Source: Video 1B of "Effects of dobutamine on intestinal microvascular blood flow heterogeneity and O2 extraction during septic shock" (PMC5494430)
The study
The authors induce fecal peritonitis in anaesthetised, ventilated female Landrace pigs, resuscitate them with fluids and norepinephrine plus either low fixed-dose dobutamine or placebo, and follow the gut and sublingual microcirculation alongside blood gases and lactate. Sham pigs serve as controls.

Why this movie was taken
It is one of two example recordings of the intestinal microcirculation at baseline, before peritonitis, shock or any dobutamine or placebo. It was taken with a handheld sidestream dark-field (SDF) camera applied directly to the tissue. There is no fluorescent label: the image is greyscale, and vessels look dark because the red blood cells in them absorb the light. Single panel, no printed clock or scale bar. Sequences in the study were 20 s long; the frame interval and scale of this file are not stated. The text does not say which intestinal surface 1B shows (jejunal villi or serosa) or which animal.

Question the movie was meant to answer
What do the vessels and the blood flow in them look like at baseline, and does flow differ between vessels or change over time?

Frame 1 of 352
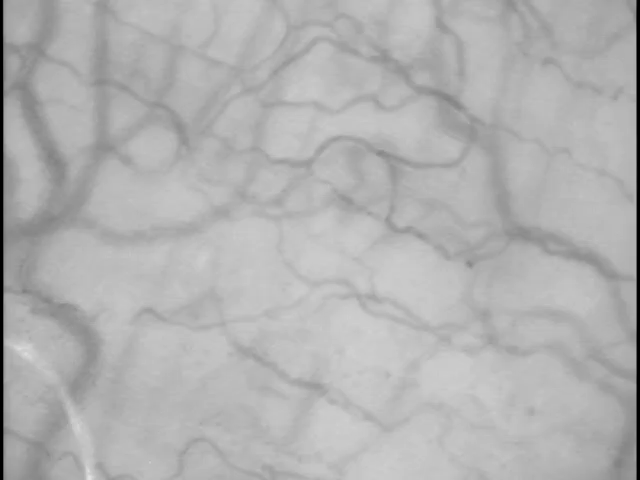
The gut wall is fed here by a branching network in which arterioles set the inflow, capillaries pass red cells close to the tissue for oxygen exchange, and venules collect them again. Haemoglobin supplies the contrast, so each dark line is a column of red cells; the vessel wall and the plasma layer beside it stay unseen. The flat, open mesh, with no finger-like villi each carrying its own capillary loop, suggests the serosal side, with vessels of the underlying muscle probably forming the blurred, deeper set.

In this anaesthetised pig before peritonitis, the network is well filled: thin, winding vessels and wider trunks both hold nearly continuous red-cell columns. Several branches join a broad trunk at the left, as collecting venules would, although only flow direction can separate a converging venule from a dividing arteriole. Paler segments may be deeper, out of focus, or carrying fewer red cells.

A filled vessel is not necessarily a flowing one, so this frame cannot give velocity. The coming frames should show whether red cells move steadily and similarly between branches. That baseline matters because sepsis typically makes microvascular flow patchy, with stopped or intermittent vessels beside fast ones, which impairs oxygen extraction even when total flow is restored.

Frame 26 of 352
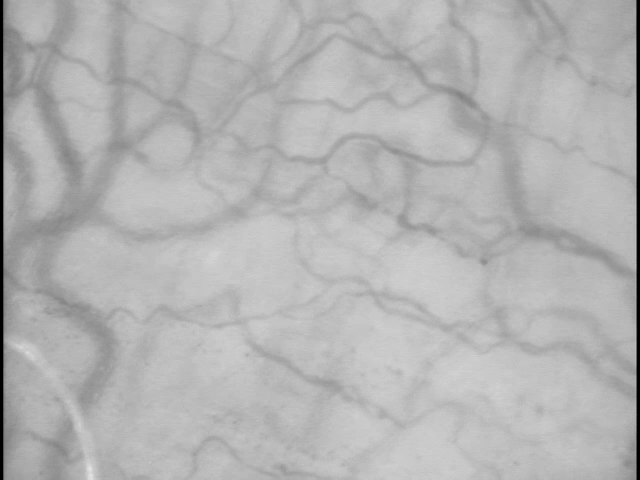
Red cells are streaming through the network while it keeps its architecture and stays filled. Followed from frame to frame, trains and pale gaps run along the arched loop in mid-network toward the collecting-trunk side, covering its visible length in about 14 frames. In the trunk's upper limb beside the small ring they run into the confluence, so at least this limb is a tributary, as expected of a collecting venule.

Neighbouring vessels differ. The capillary that leaves the loop and runs obliquely to the junction opposite the trunk carries red cells toward that junction at about two-thirds of the loop's speed, then at only about a quarter of it from around frame 19, with a dark train behind a pale gap. Something is probably holding up this one column while its feeding loop keeps its pace.

The tissue slides steadily under the probe almost as one sheet, so vessels entering at the margin are not newly recruited. The winding capillary beside the lower trunk becomes traceable because the whole field sharpens within the first few frames, not because red cells entered it.

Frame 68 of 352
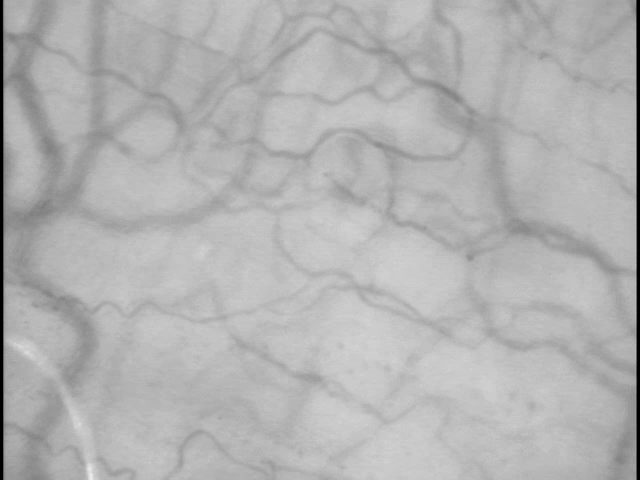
Red cells keep flowing while the gut wall first comes to rest, then turns around and slides quickly from about frame 61. The sheet travels together, about a third farther near the collecting trunk than at the opposite junction, so the serosa stretches or rotates slightly as it moves. A ventilator breath, a weak contraction of the gut muscle or hand movement could each do this, and vessels newly seen at the margins came into view with it rather than being recruited.

Flow in the arched loop holds nearly the same speed and direction, and red-cell trains still pass along it during the slide. The trunk's upper limb keeps delivering blood to the confluence. The oblique capillary stays slow until about frame 37, then returns to roughly two-thirds of the loop's speed. Its slowing was therefore temporary and its own, not a fall in supply to the region.

The wider vessels keep their calibre, and no branch empties, so arteriolar tone shows no obvious change. Flow is continuous in these vessels but uneven between them and over time.

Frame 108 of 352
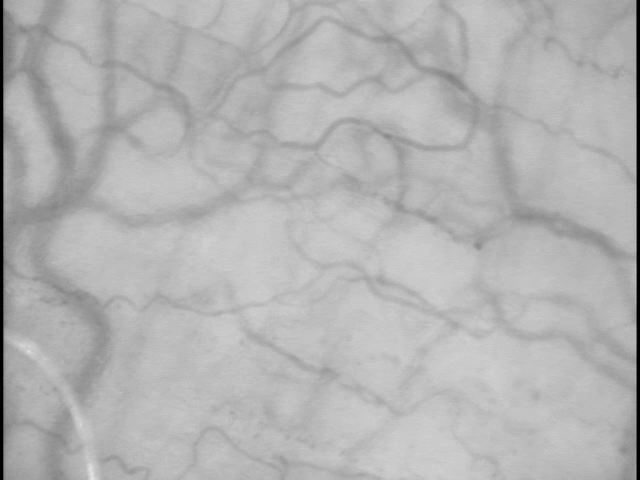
The gut wall finishes its quick outward slide near frame 74, then reverses and recoils, fast for a few frames and then as a slow creep. By the end most of the displacement along the slide is undone, with slight turning because the ring side returns differently from the opposite junction. A fast excursion followed by slow return suits a ventilator breath or a brief contraction that relaxes; a hand could do the same.

Blood flow ignores this movement. Red cells run along the arched loop at nearly constant speed during both slide and recoil, and keep entering the confluence through the trunk's upper limb. In the capillary crossing the central ring and running obliquely to the junction, a bright gap creeps toward the junction at less than a tenth of the loop's speed, beginning near frame 65, while fainter traces suggest quicker red cells around it. The changing dark stretches there are therefore travelling blood, not focus. The slow body may be a leukocyte, which transmits the light that red cells absorb, but a plasma gap is possible.

The trunk and its branches keep their calibre, so arteriolar inflow shows no obvious change.

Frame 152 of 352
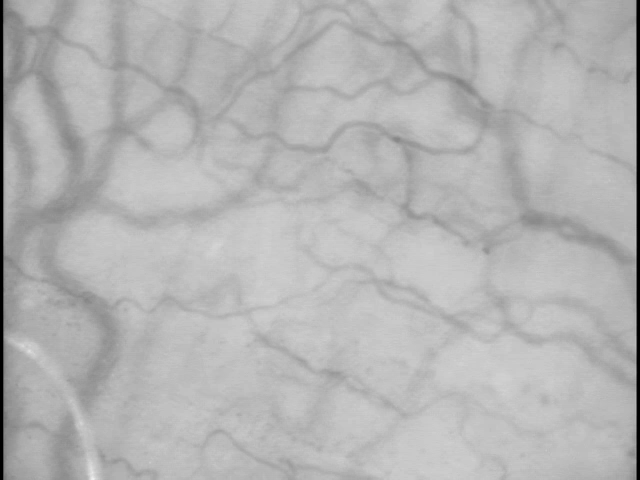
One capillary slows and recovers while its neighbours keep their pace. In the capillary that crosses the central ring and runs to the junction, red cells fall to about a quarter of the loop's speed between roughly frames 109 and 127, as pale gaps followed by dark, packed trains move toward the junction. They then return to about two-thirds of it. The dark, beaded stretch farther along is thus a travelling train. A large cell squeezing through, perhaps a leukocyte, would hold up the red cells behind it in this way, though an uneven split of red cells at the branch point could contribute.

The arched loop that feeds it stays fast throughout, and the trunk's upper limb keeps delivering red cells to the confluence. This, with unchanged calibre of the trunk and its branches, argues against arteriolar constriction.

The gut wall creeps through the last of its recoil, rests from about frame 140, and from about frame 149 begins to move outward again along the line of its earlier slide. The repeat favours a recurring driver, such as ventilation, over chance probe movement.

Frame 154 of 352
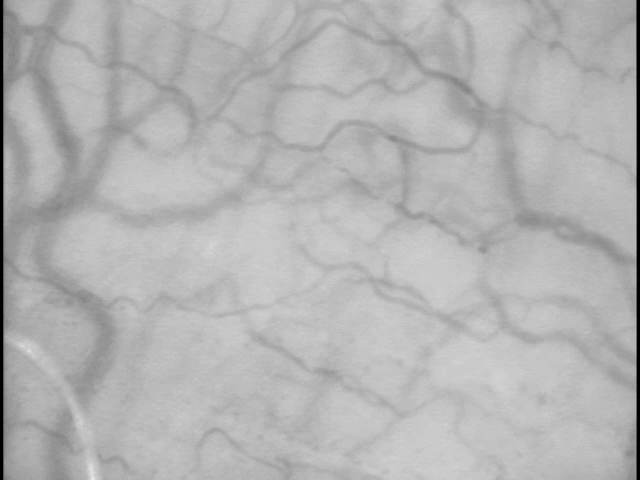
The gut wall is accelerating into its outward slide: the second of these two steps is about twice the first, and the trunk, ring, loop and opposite junction move by nearly the same amount, as one sheet. The motion builds on the drift already under way rather than being a jump from rest.

Red-cell filling can change visibly from one frame to the next because the flow is fast. Around these frames, trains and gaps advance along the arched loop quickly enough to cross a short limb within two or three frames. The lower arc of the small ring beside the collecting trunk pales until only a dark stub remains at the trunk side, and a short side branch in mid-network becomes easier to trace. Passing gaps and trains could produce both, but the ring is too blurred for its flow to be followed, so slight tilt remains possible and this is not evidence of intermittent flow.

The larger vessels keep their calibre and filling, so nothing indicates altered vascular tone.

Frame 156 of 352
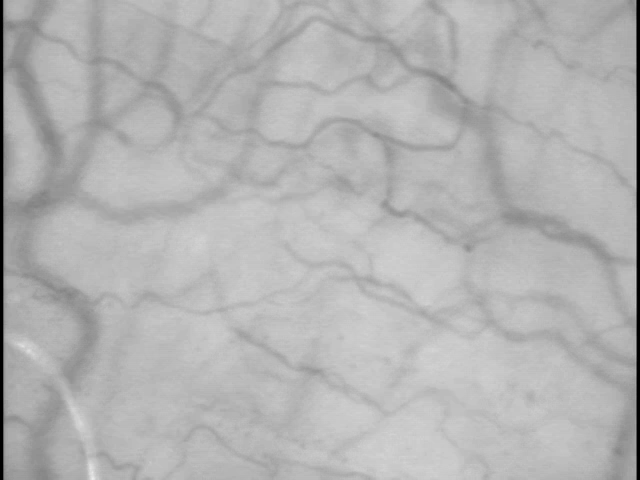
A pale gap in the red-cell column is passing along the arched loop toward the collecting-trunk side, at around the loop's usual speed or slightly faster, while the tissue slides. Flow therefore continues during the movement. In the fine oblique capillary near the middle, a dark patch now sits upstream of a pale gap, where before it was a beaded line down to its branching point. Such unevenness fits trains and gaps travelling in this network, although blur or tilt can also hide so thin a vessel at this pace.

The upper limb of the small ring pales slightly too, with no narrowing to suggest constriction.

The gut wall keeps sliding the same way and each step is larger than the last. The trunk, ring and opposite junction travel by similar amounts, slightly more on the trunk side, so the serosa is being pulled along almost as one sheet. The broad vessel appearing at the far margin was carried into view, not recruited.

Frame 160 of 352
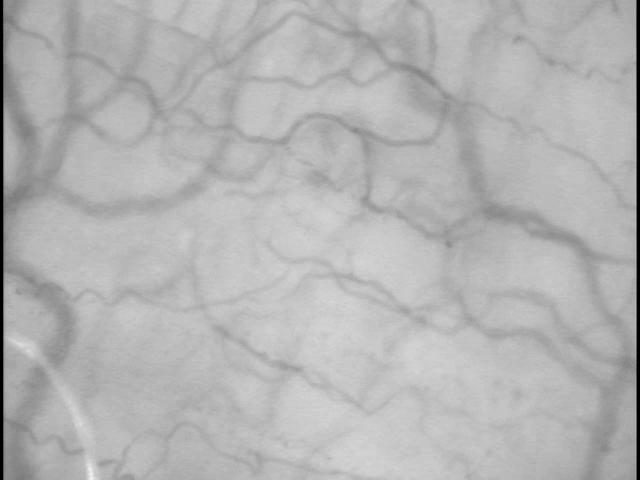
The gut wall's slide is losing speed: it covers about two-thirds of this interval's distance in the first two frames and then moves in much smaller steps, without quite stopping. Slack tissue being taken up near the end of a breath would do this, as would the probe coming to rest. The collecting trunk's upper confluence reaches the margin and the stretch linking it to the lower trunk leaves view, so neither has stopped carrying blood.

The pale gap travelling along the arched loop continues toward the trunk side, so red cells keep moving as the tissue slows.

Fine vessels become traceable together. The small ring's lower arc is complete again, the loops beside it sharpen, a faint curved vessel appears above the oblique capillary, and that capillary is beaded down to its junction. Red cells could have refilled any one of them, but recovery in several at once points to less blur. The paling of the ring was therefore probably mostly focus or motion blur; the oblique capillary's beading still suggests uneven red-cell spacing.

The wider vessels keep their calibre and filling, giving no sign of altered tone.

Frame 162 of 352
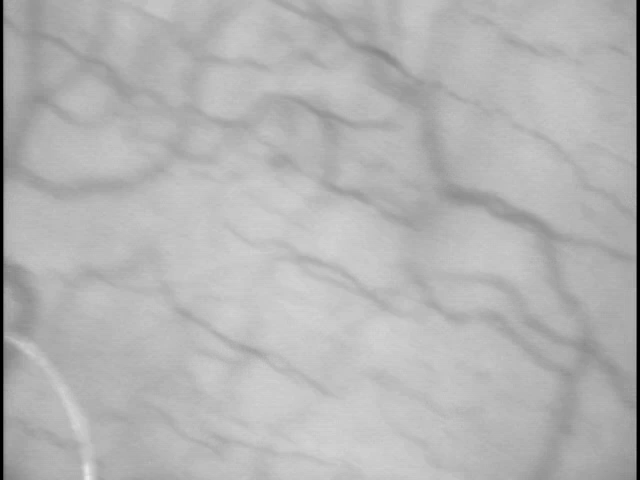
The gut wall lurches, and this looks like slippage added to the slide. After one moderate step it jumps in the last one by roughly three times the largest step seen earlier in this slide, and its path swings noticeably to the side. Vessels across the field move by almost the same amount, as a whole sheet of loose serosa slipping under the probe would. The earlier outward slide, near frames 61–74, showed no such jump, so a breath alone is an incomplete explanation; hand movement or a sudden loss of grip between probe and tissue probably contributed. The collecting trunk's upper confluence has been carried out of view.

Capillaries lying along the slide stay traceable while those crossing it fade: the ring loses its side limbs, the nearby loop loses its far limb, and the oblique capillary keeps its course but loses its beading. This dependence on orientation points to motion blur rather than loss of red cells. The wider vessels remain filled without clear constriction, but flow cannot be judged during this step.

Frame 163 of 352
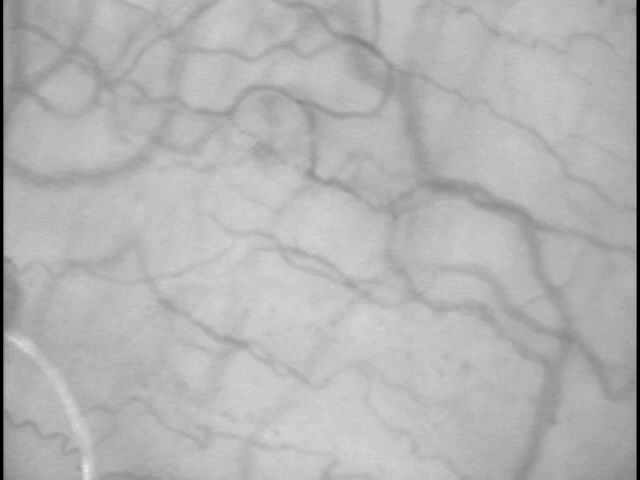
The capillaries that faded during the lurch were still carrying red cells: one frame later the ring has both side limbs, the nearby loop has its far limb, and cross-links elsewhere in the network reappear together. Refilling of so many separate vessels at once is implausible, so this strengthens the motion-blur reading and shows no interruption of perfusion.

The gut wall is still moving fast along the new path. It travels roughly two-thirds as far as in the previous frame, again nearly equally at the ring and the opposite junction, but the image is sharp enough that the slip is evidently losing speed.

With the tissue clearer, the finest capillaries near the lower margin prove strongly wavy, one almost corkscrew-shaped, where blur had smoothed them into straight lines. Such slack probably lets capillaries lengthen without being pulled shut as the gut wall stretches. Wider vessels keep their calibre and filling. The oblique capillary is slightly uneven again, compatible with the trains and gaps seen travelling along it before.

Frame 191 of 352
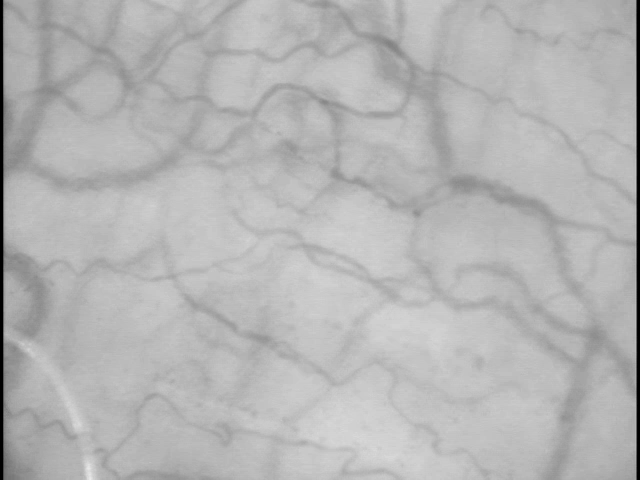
The gut wall now recoils: it drifts a little farther until about frame 166, then creeps back the opposite way and gathers speed toward the end of the interval. The ring side returns slightly farther than the opposite junction, so the serosa stretches or turns a little as it goes. Reversal favours a back-and-forth driver, such as ventilation or a gut contraction followed by relaxation, although a returning hand could do the same. The collecting trunk and the curved vessel below it re-enter view still full of red cells.

Red cells continue to stream along the arched loop toward the trunk side. Against them, a single bright body creeps the same way at only a few per cent of their speed. Leukocytes appear in such recordings as bright defects in the red-cell column, and those moving slower than the stream are counted as rolling [PMC6164176]; this is probably one, although a plasma pocket cannot be excluded. The oblique capillary shows a similar slow bright body and has itself slowed by the end.

One limb feeding the junction looks slimmer and paler, but sharper focus could explain this, so constriction is not established.

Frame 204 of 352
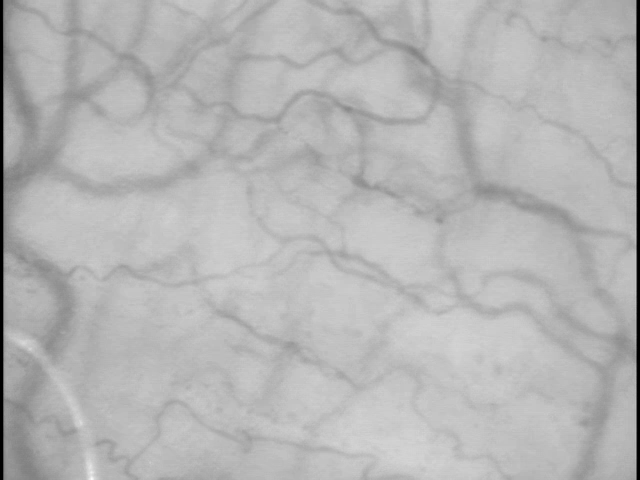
A slow train of red cells is entering the oblique capillary. Behind a pale gap near its start, a dark, packed train advances toward the junction at about a quarter to a third of its usual speed, which explains why the vessel's beginning pales and darkens in turn. The arched loop beside it keeps its fast flow, so the delay belongs to this capillary rather than to the inflow. A bright body, probably a rolling leukocyte, continues to creep along the loop in the direction of flow while red cells overtake it.

Other fine vessels also change: a limb entering the central pair and the thin loop beside the ring become easier to trace. Moving trains could account for these as well, though slight tilt during the recoil remains possible.

The gut wall keeps recoiling, fairly steadily at first and faster over the last few frames, with the collecting trunk, small ring and opposite junction carried by similar amounts. Return toward its earlier position still favours ventilation or gut relaxation. The trunk's second upper limb and more of its lower course come back into view filled with red cells, and the wider vessels show no narrowing.

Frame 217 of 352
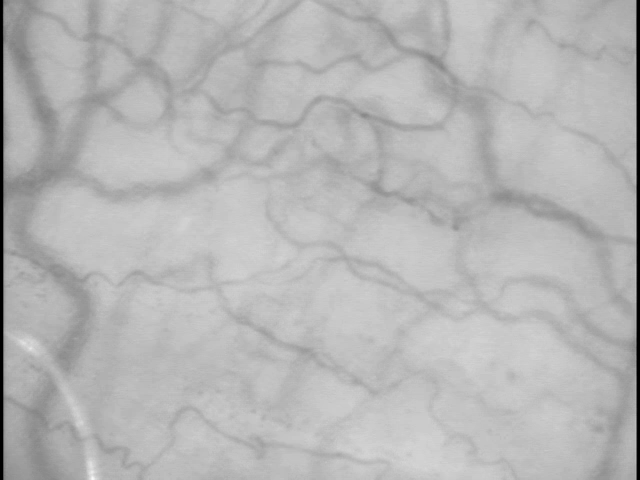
The packed train in the oblique capillary travels on and reaches the junction opposite the collecting trunk near the end of the interval, still at roughly a quarter of the speed of red cells in the loop. Darkness moves along this vessel rather than appearing and vanishing in place, so its altered traceability is moving blood; tilt can only add to it. The arched loop remains fast, with a bright body still creeping along it. Flow is thus continuous but uneven between vessels that share a branch point.

The gut wall continues its recoil but loses speed: it moves quickest in the first few frames, then creeps. The small ring, collecting trunk and opposite junction are displaced by similar amounts, so the serosa still moves largely as one sheet. Slowing return suits passive recoil, as in expiration or muscle relaxation, though a hand coming to rest would look alike. The stretch joining the trunk's upper confluence to its lower course slides back into view filled with red cells, so this drainage route probably stayed perfused while out of sight. Wider vessels keep their calibre and filling.

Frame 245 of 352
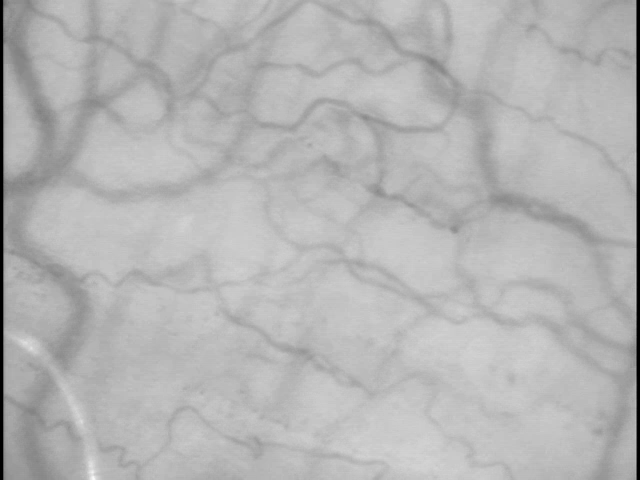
The gut wall reaches the end of its recoil, rests, and from about frame 240 begins its third outward slide, slowly and then faster. This start comes about 91 frames after the second, nearly the same spacing as between the first two (about frames 61 and 150), which strengthens a regular driver such as ventilation. The recoil stops well short of where the tissue lay before the lurch, so that event left a lasting offset, as slippage of the probe would. The trunk and ring moved somewhat more than the opposite junction during the final creep, so the serosa slackened slightly between them.

In the oblique capillary leading to that junction, a pale gap with a dark train behind it advances slowly, then faster at the end. It travels along the vessel, so it is a real gap in the red cells rather than tilt or blur, and the same reading suits similar gaps seen earlier. The arched loop keeps its fast flow, and a second slow bright body, probably another rolling leukocyte, follows the first along it. The wider vessels stay filled without narrowing.

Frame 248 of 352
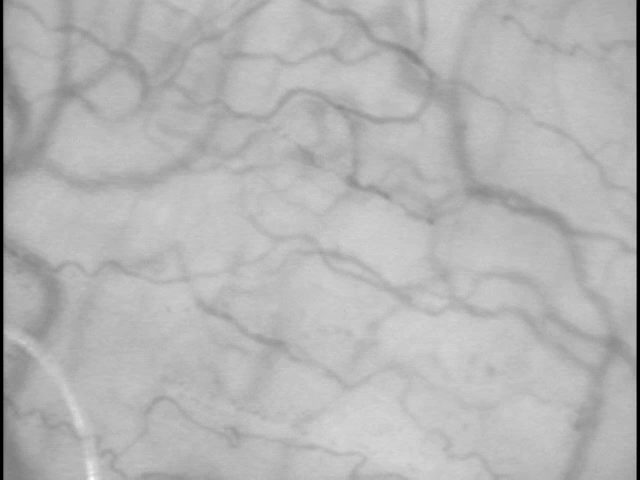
The pale gap in the oblique capillary now runs quickly toward the junction, at several times its speed of a few frames earlier and close to two-thirds of that in the loop, with a dark train behind it. Flow in this capillary has therefore recovered from its slow phase. A gap that moves relative to the vessel cannot be produced by the slide alone. Trains also continue along the arched loop, so perfusion goes on while the tissue moves.

The gut wall keeps sliding outward at a nearly steady pace. The small ring, the lower trunk and the oblique capillary's junction shift by similar amounts, so the serosa is again carried as one sheet. The stretch joining the collecting trunk's upper confluence to its lower course slips out of view, as it did during the previous slide, which further favours a cyclic driver such as ventilation.

At the opposite margin, a confluence with a broad vessel comes fully into view, already filled with red cells, so it was carried in rather than recruited. The wider vessels keep their calibre and filling.

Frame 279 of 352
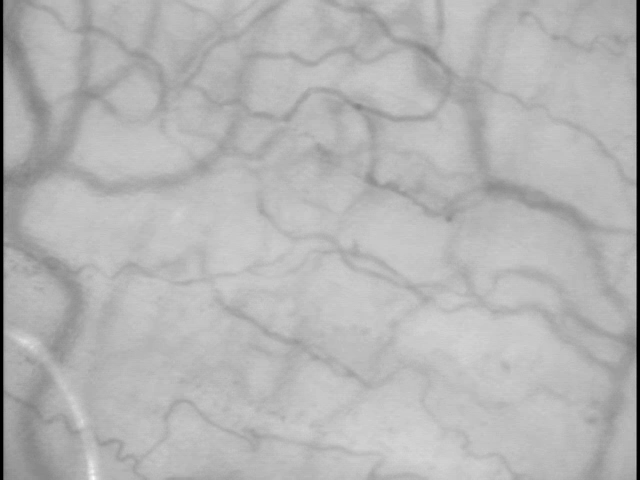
The gut wall completes its outward slide near frame 253 and recoils again, slowly at first and then at a fairly steady pace. The outward slides have now begun near frames 61, 150 and 241 and ended near 74, 166 and 253, so the cycle is about 91 frames. That is roughly 5 s if this file spans the study's usual 20 s, or 3–4 s at the 25–30 frames per second common for such cameras; either is a plausible ventilator rate, so ventilation is the likeliest driver. The trunk's upper confluence and its link to the lower course return already filled with red cells.

The oblique capillary now carries red cells steadily toward its junction at about two-thirds of the loop's speed, without its earlier slowing. The lower oblique capillary runs at least as fast as the loop and toward the collecting-trunk side, so the evening-out of its darkest bead is red cells moving on. Along the arched loop, a bright body creeps with the stream at about a twentieth of red-cell speed, as a rolling leukocyte would. Wider vessels show no clear narrowing.

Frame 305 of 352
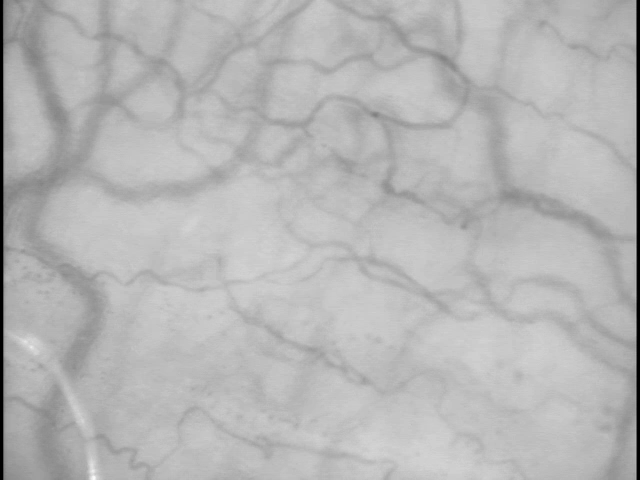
The gut wall finishes most of its recoil and settles, moving quickest over the first ten or so frames and then only creeping. Earlier recoils also ended in a creep, so the repeated profile suits passive expiration and strengthens ventilation as the likely driver. The collecting trunk, small ring and opposite junction shift by similar amounts, but the wavy capillaries near the lower margin travel about a quarter less, so the serosa stretches or turns slightly between them.

With the tissue settling, a pale gap followed by a dark train crosses the arched loop, which explains the brief paling of its limb. From about frame 300 two bright bodies travel close together along it, far slower than the red cells, probably rolling leukocytes. The oblique capillary flows at two-thirds of the loop's speed or faster. The lower oblique capillary resolves into two closely apposed strands, but trains still move along it toward the trunk side, so its uneven darkness combines overlap with moving red cells.

The winding capillary near the lower trunk is soon traceable right up to it as nearby tissue specks sharpen, so its earlier gap was probably local tilt. The wider vessels stay filled without narrowing.

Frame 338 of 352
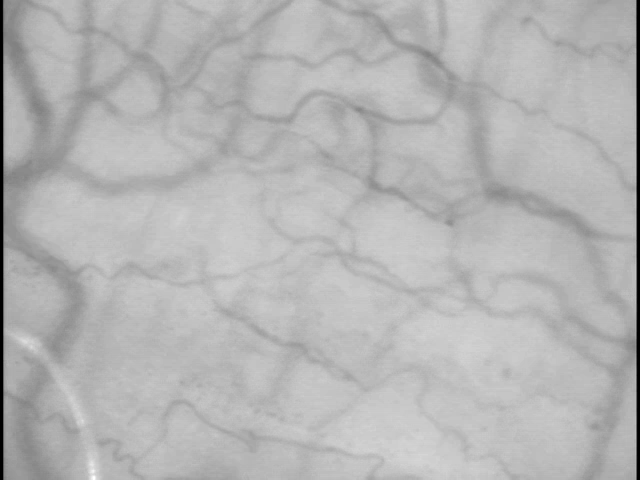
The gut wall rests for most of this interval, then begins its fourth outward slide near frame 334, with nearly all the displacement in the last few frames. The collecting trunk, small ring and opposite junction shift by similar amounts, so the serosa again moves largely as one sheet. This start follows the previous one by about 93 frames, in step with the earlier spacing, strengthening ventilation as the likeliest driver.

The long rest gives the clearest view of flow. The tissue hardly moves, yet red cells pass steadily along the oblique capillary toward its junction and along the wavy capillary near the lower margin toward the trunk side, both close to the loop's usual speed. In the arched loop two bright bodies creep together at less than a tenth of red-cell speed, as rolling leukocytes would. Brief paling and recovery of the thin branch beside the ring fits passing gaps, though its flow was not readable here. No slowing of the oblique capillary recurs.

Once sliding resumes, blur smooths some beading, and a thin capillary beyond it becomes traceable by tilt rather than recruitment. The wider vessels stay filled without narrowing.

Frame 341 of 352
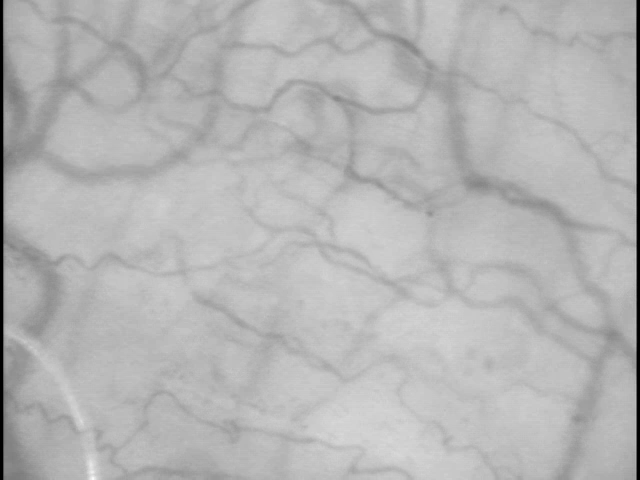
The gut wall carries on its fourth outward slide, fastest in the first two steps and slower in the last. The small ring, the opposite junction and the oblique capillary's end shift by similar amounts, so the serosa still travels largely as one sheet. For the third time the link between the collecting trunk's upper confluence and lower course slips out of view, while the confluence with a broad vessel at the opposite margin comes further in, already filled. This repeated path fits ventilation tugging the bowel, and neither change means altered perfusion.

Red cells keep running along the arched loop in their usual direction and at about their usual speed during the slide, and the lower oblique capillary keeps flowing too, so the tug does not stop capillary flow here. In the loop beside the ring, the limb lying across the slide fades while the ring's lower arc, lying along it, becomes clearer, as motion blur would predict. The oblique capillary pales at its start, where either a passing gap or blur could be responsible. The wider vessels stay filled without clear narrowing.

